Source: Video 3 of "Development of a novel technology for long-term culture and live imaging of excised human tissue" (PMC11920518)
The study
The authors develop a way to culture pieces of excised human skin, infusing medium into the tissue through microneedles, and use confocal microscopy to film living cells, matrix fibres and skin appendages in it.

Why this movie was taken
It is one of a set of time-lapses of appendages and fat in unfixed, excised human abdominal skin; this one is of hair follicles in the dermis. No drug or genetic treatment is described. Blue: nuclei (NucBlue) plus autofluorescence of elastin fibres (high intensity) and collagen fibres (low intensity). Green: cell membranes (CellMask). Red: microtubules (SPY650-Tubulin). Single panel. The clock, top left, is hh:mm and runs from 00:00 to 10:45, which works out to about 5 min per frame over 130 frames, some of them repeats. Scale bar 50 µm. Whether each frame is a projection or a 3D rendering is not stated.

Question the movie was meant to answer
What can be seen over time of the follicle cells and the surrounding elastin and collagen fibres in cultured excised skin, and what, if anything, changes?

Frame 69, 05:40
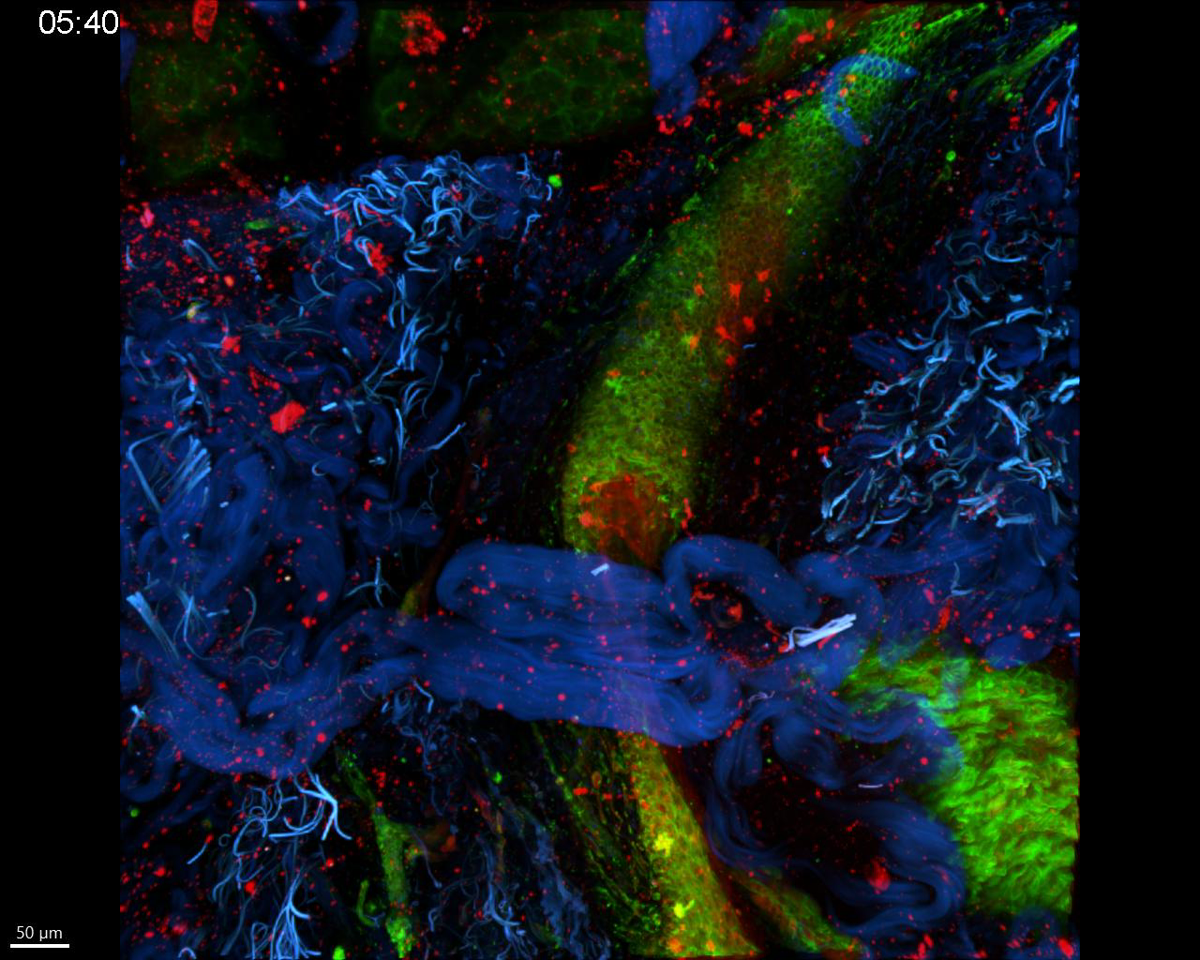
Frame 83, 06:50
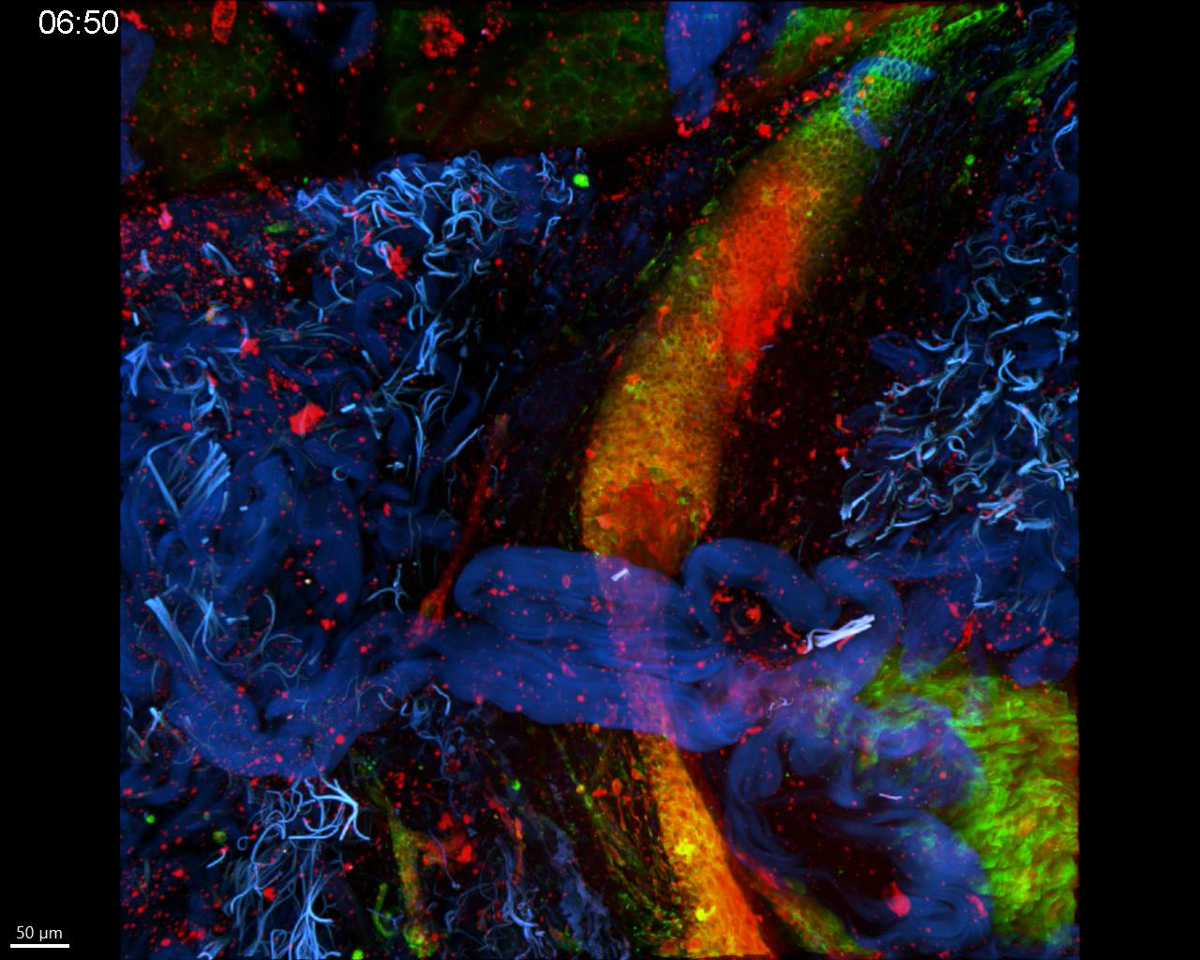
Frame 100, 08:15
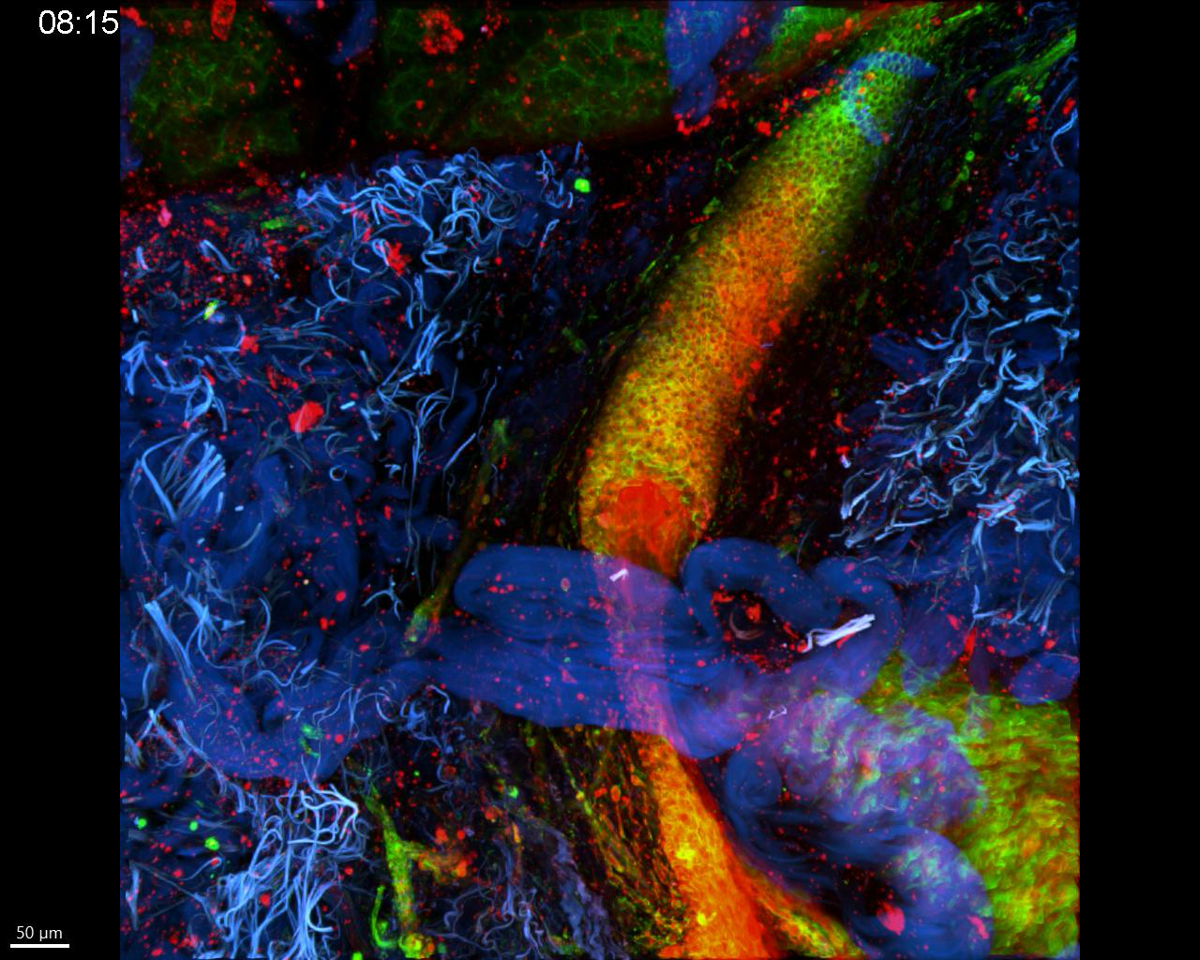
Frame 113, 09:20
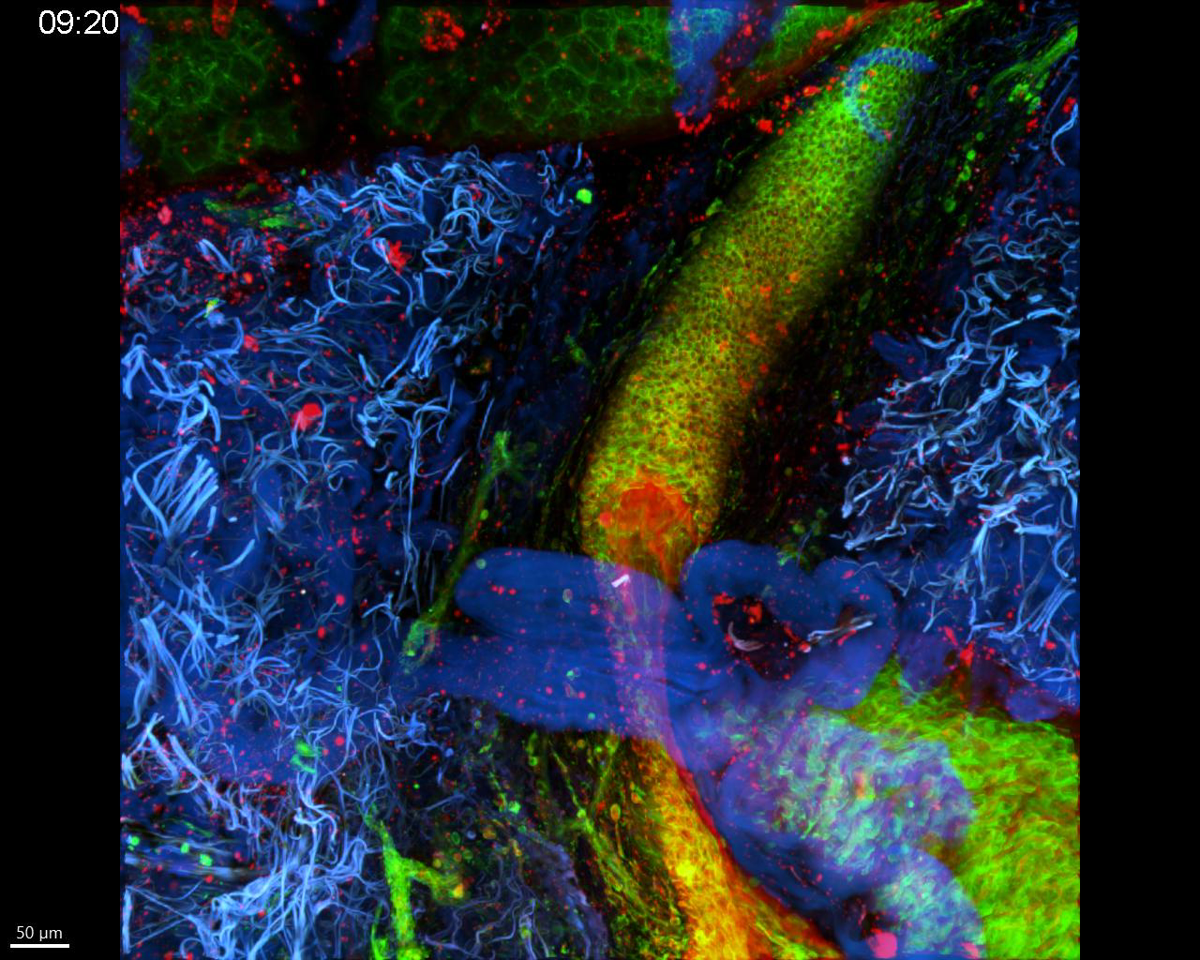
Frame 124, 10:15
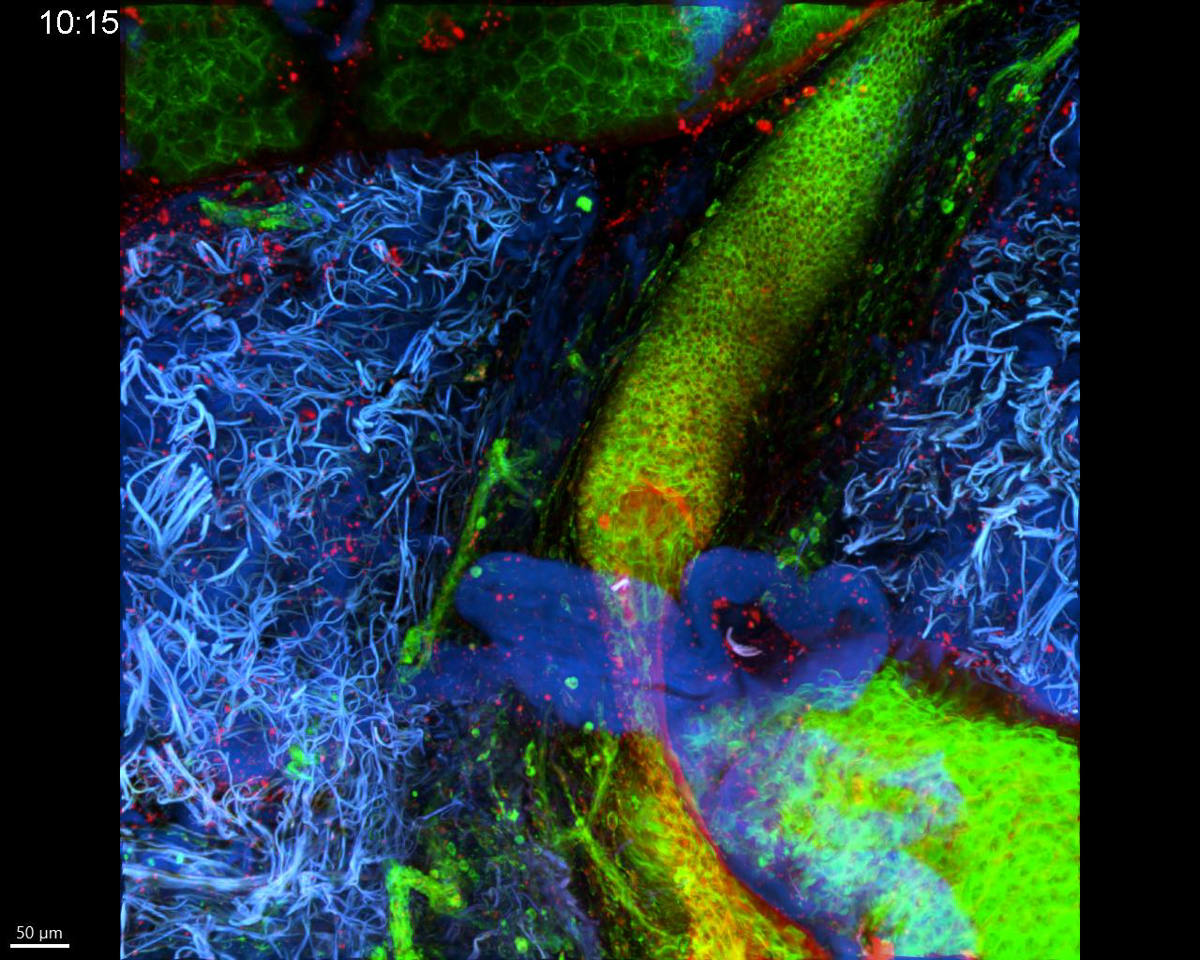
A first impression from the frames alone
Follicular keratinocytes undergo a delayed, transient, appendage-selective rise in tubulin-dye signal after about 5 h. Seen: for almost 5 h the shaft is dominated by CellMask. Tubulin-dye signal then rises, steeply between about 06:05 and 06:50, and partly declines after about 07:30, while the lower follicle keeps more of its gain. The probable sebocytes gain little. Known: SPY-tubulin is cell-permeant and brightens on tubulin binding, and the related SiR-tubulin can be exported by efflux pumps. Inference: a hair-sheath-specific change in dye entry, efflux or microtubule state is possible, including a stress phase that later eases. A changing imaged depth could produce much of it, and no filaments are resolved.

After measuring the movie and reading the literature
Follicle tubulin dye surges late, then fades
In one film of one follicle in living excised human skin, a dye for the cell skeleton stayed faint for about five hours, then brightened many-fold in the upper follicle and faded by about 70%, for reasons the film cannot settle.

The cause cannot be tested here: the paper gives no dye schedule, and the film has no efflux inhibitor, viability dye or fixed-depth stack. What follows separates what is seen from what is guessed, in one follicle.

Seen. For nearly five hours the tubulin dye is faint in most of the follicle. In the upper shaft it then rises from about 10 to 208 display units between 04:45 and 07:25, and falls to 60 by the end. Twelve of twelve points along the follicle rise, without a clean front. The lower follicle peaks later and keeps more. The first reader's description is right.

Could it be depth? The tissue did move: new elastin appears from about frame 50, and everything brightens after frame 100. But the membrane-dye mosaic still matches through the rise (0.67 between frames 69 and 93), and 63 red specks hold steady to frame 107. In most of the shaft green falls as red rises, though at the tip both rise. Depth therefore contributes but probably does not cause the rise. The fall is less secure, because by frame 113 the mosaic has largely changed. A fixed tile grid also makes local green values unreliable.

Is it selective for the hair sheath? No. Three of three probable sebaceous lobes gain, by about two- to threefold, as do the one strand and the one stromal spot measured. The follicle gains most.

One extra finding is tentative. Eight of eight branched cells chosen by eye reach half-maximum 45-80 minutes before the epithelium beside them, or 25-45 minutes by a fixed threshold. They were chosen because they were bright early, so part of this lead is built in, and some ordinary epithelial picks also led slightly. By eye they are absent at frame 52 and distinct by 65. No marker identifies them.

Inferred. The most likely account is that probe reached this region late and entered or left cells at different rates. The nearest paper I opened shows that SiR-tubulin, a related probe, is a P-glycoprotein substrate, and the culture infuses fluid through needles. Against this are the missing front and the loss of membrane dye where red gains, which fits injury better. A real rise in microtubules is unlikely.

The only other tubulin-dye film shows steady decline, but contains no follicle. The paper does not mention the surge; the figures opened, 1 and 4, do not show it. This is a real signal change, probably about the probe, of modest interest.

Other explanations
1. Depth or projection change as main cause (about 20%; certainly contributes). For: new elastin from about f50; green steps down at f56-62 in the shaft while it rises at the tip; blue and green rise widely after f100; mosaic correlation declines steadily. Against: mosaic still 0.67 from f69 to f93, opposite channels in most of the shaft, steady specks, branched cells seen before and after the peak.
2. Injury, energy loss or leak altering probe entry or efflux (about 20%). For: onset hours into imaging; CellMask falls most where red gains most. Against: mosaic kept through the peak, green recovers, red falls. No viability test.
3. Real rise in polymerised tubulin (about 5%). No filaments resolved; a near 20-fold change is implausible.
4. Display, codec or tile processing (about 5%). Grid and seams exist, so the green-red inverse relation is itself unsafe. It would not produce branched cells.
5. Global red laser or gain change: unlikely, given the specks.

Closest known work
Nearest opened: PMC6994698 (passages on SiR-tubulin). SiR-tubulin and Tubulin Tracker Green are P-glycoprotein substrates, barely stain MDR1-overexpressing cancer cells, and lose signal on chilling. Same: taxane-probe brightness depends on efflux and microtubule state. Differs: cell lines, SiR rather than SPY650, no delayed rise and fall in tissue. Left as new: only the observed time course in one human follicle, and the possible earlier gain in 8 cells.
PMC11920518 (source, opened): same movie, change not described.
PMC5771559 (search abstract only): dye-accumulation assay for ABC transporters; other dye and cells.
PMC6435804 (search abstract only): melanocyte precursors of human outer root sheath, side-population method; bears only on possible cell identity.
Eight searches returned no report of delayed tubulin-probe staining in a human follicle.

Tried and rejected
Depth as the only cause, by registering the cell mosaic (a check capped shifts at 20 px and was redone): weakened, not eliminated. Gain change, by 63 specks. Travelling front, by half-rise maps and 12 axis points: none clean. Automatic picking of branched cells gave 38 objects, mostly specks or ordinary epithelium; 8 were kept by eye, so the lead is not an unbiased estimate. Half-rise is biased early for bright cells because values level off near 220; the fixed threshold gives a smaller lead but also favours brighter cells. One seam test on column steps at x=720 was inconclusive; the grid test was positive.

